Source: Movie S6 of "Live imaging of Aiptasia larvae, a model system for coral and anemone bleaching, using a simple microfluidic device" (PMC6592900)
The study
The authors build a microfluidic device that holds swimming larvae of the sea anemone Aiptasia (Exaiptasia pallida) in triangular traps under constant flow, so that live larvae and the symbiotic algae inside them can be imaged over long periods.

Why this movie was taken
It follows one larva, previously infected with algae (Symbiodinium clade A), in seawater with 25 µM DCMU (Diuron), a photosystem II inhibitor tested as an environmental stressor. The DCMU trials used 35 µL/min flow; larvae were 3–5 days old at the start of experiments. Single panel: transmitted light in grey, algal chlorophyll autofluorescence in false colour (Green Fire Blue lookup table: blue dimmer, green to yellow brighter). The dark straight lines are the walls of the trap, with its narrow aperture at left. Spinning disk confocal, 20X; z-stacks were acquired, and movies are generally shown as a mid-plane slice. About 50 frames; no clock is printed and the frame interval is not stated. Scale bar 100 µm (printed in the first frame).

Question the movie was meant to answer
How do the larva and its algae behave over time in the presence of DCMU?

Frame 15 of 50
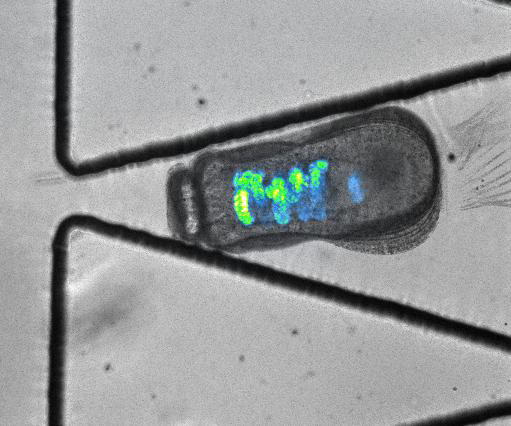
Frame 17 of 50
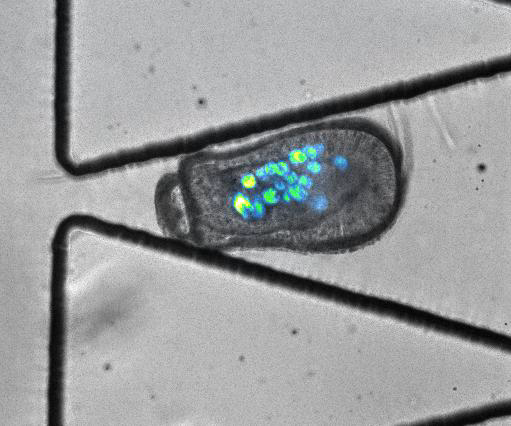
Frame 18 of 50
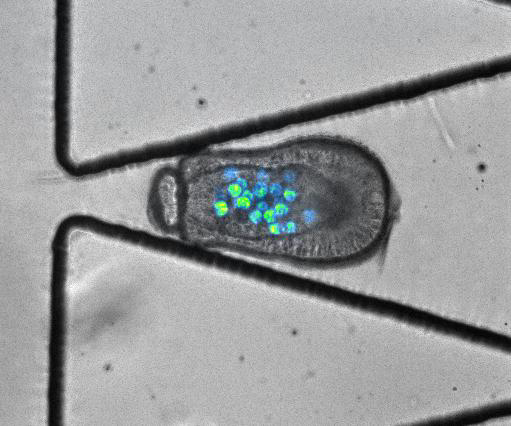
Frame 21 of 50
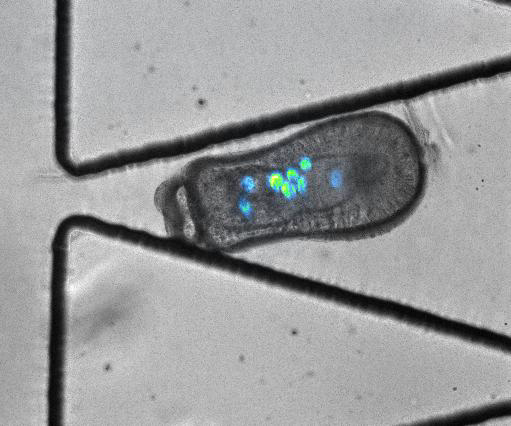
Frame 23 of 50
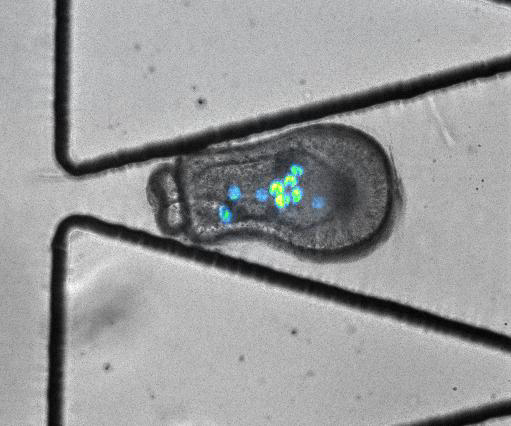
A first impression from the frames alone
One episode removes about half the algae as an intact, fluorescent group while the other half stays. Seen: about twenty algae are inside in frame 18. In frame 19 about a dozen lie outside the mouth and about seven remain visible inside, and the later count settles at seven to ten. The expelled cells are round and strongly fluorescent. Established: cnidarian bleaching can occur by loss of whole algae as well as by pigment loss. Inference: an all-at-once loss that stops at about half suggests two populations held differently, or one coordinated ejection, rather than steady leakage. DCMU is not shown to be the cause.

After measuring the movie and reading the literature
Anemone larva spits out half its algae
One trapped anemone larva kept in a weedkiller ejected about half of its resolvable algae (about 16 down to 8) through its mouth between two images taken five minutes apart, and about eight stayed inside for the next two and a half hours; the paper already shows and plots this event, and its cause is untested.

The event is real, in one larva. Before frame 19 it holds at least 14-16 resolvable algae. In frame 19 about a dozen round, brightly coloured cells sit in and beyond the trap aperture, directly in front of the mouth, and 8 blobs remain inside. The inside count then averages 7.6 until the end. Inside plus outside signal in frame 19 is about 99% of the earlier inside median, though display values make this approximate. Outside and inside cells are similar in size and brightness. The loss falls within one interval, which Figure 6 shows to be 5 minutes, at 95 minutes.

The apparent surge in algae in frames 14-16 is not biological. The same cells appear several times because the larva moved during the z-stack and the movie is projected. The same peak is present in the paper's plot.

The first reader inferred either two populations held differently or one coordinated ejection. One ejection fits. Two populations are not demonstrated. After the event the remaining algae keep a roughly fixed three-dimensional arrangement that turns with the larva: a rigid template matched 5.67 of 8 points on average in 9 held-out frames, better than all 200 shuffled versions, although 3 of the 9 fitted poorly. Before the event the same template fitted no better than chance, because algae are crowded and the body changes shape. Whether the expelled cells were loose beforehand is unknown. Retained algae also lose about 30% of displayed signal later on, which could be dimming.

A plain explanation must be considered. These larvae were only one to two days past mixing with algae. Aiptasia larvae take algae into the gastric cavity before engulfing them, and in one study most infected larvae contained three or four. This larva may have carried unengulfed algae and simply emptied its gut. DCMU-driven release from host cells followed by expulsion is the main rival. One treated larva cannot separate these. None of three seawater movies shows an expulsion in the frames sampled, but they use transmitted light, other larvae and mostly shorter spans. One has two alga-sized bodies already outside the mouth.

The event is the source paper's headline demonstration: text, movie caption and Figure 6, whose plot shows inside fluorescence dropping by roughly half and staying down, although the caption says about one third. Bulk release of live algae is known in adult Aiptasia as routine egesta. What is added is modest: counts, the rigidity of the retained algae, the projection artefact, and the caveat that expelled algae may never have been intracellular. Labelled host membranes and second-scale imaging of matched untreated larvae would decide it.

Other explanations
1. DCMU-driven bleaching: algae left host cells by exocytosis during the first 95 min and were then expelled. About 30%. For: DCMU is used to induce bleaching; naked-algae expulsion dominates adult Aiptasia bleaching under most stresses tested. Against: one larva, no matched fluorescent seawater larva. Cells moving from tissue to lumen would not change the inside count, so the flat count before frame 19 does not exclude this.

2. Mechanical or behavioural ejection from trap compression or contraction, unrelated to DCMU. About 12% as main cause; could trigger either route. For: larvae are slightly compressed in the device; S4 shows alga-sized bodies outside a seawater larva; body shape changes strongly in earlier frames. Against: the larva is similar in shape and position in frames 18 and 19.

3. Steady leakage, focus loss or imaging artefact. Under 2%. Against: cells are seen outside, the inside level falls in one interval and stays low, and inside plus outside signal roughly balances.

4. Shedding of intact host cells containing algae. About 1-2% for the whole group; possible for the one alga at the dark round body in frame 19.

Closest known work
Nearest: PMC6592900 (opened), the same event shown and plotted. Left as new: cell counts, the rigidity of the retained set, and the projection artefact behind the pre-event peak.
PMC9341449 (opened, passages): adult Aiptasia release algae in discrete pellets (egesta), viable for at least 48 h, as routine release; same bulk release of algae, differs in adult stage, pellet scale and no stress.
PMC4847765 (opened, passages): adult Aiptasia lose mostly naked algae by exocytosis or a related mechanism under most stresses; same whole-cell loss, differs in population measurements and no DCMU passage found.
PMC4726165 (opened, passages): larvae take algae into the gastric cavity, then phagocytose them, most holding three or four; basis for loose luminal algae, no expulsion.
PMC4262390 (opened, passages): corals expel algae both without stress and under moderate heat.
PMC2432043 (abstract only, not opened): green hydra expel algae during feeding.

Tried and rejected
First larva segmentation gave unusable body axes because the wall mask swallowed the larva; only its counts of outside blobs are used, and it was redone with fixed trap lines. First 3D template run crashed, fixed in a check. Axial positions alone could not separate retained from expelled cells. Finding the retained template before the event failed: chance level. Gradual earlier loss was looked for and not seen: signal and counts fluctuate but recover through frame 18. After the event inside signal drifts down by roughly 30% (210k to 147k) while the count stays near 7-8, so dimming (photobleaching, depth or DCMU) of the retained algae is not excluded. The frames 14-16 increase was rejected as projection of moving cells. Seven literature searches returned no other live larval expulsion recording; a limited open-access search.

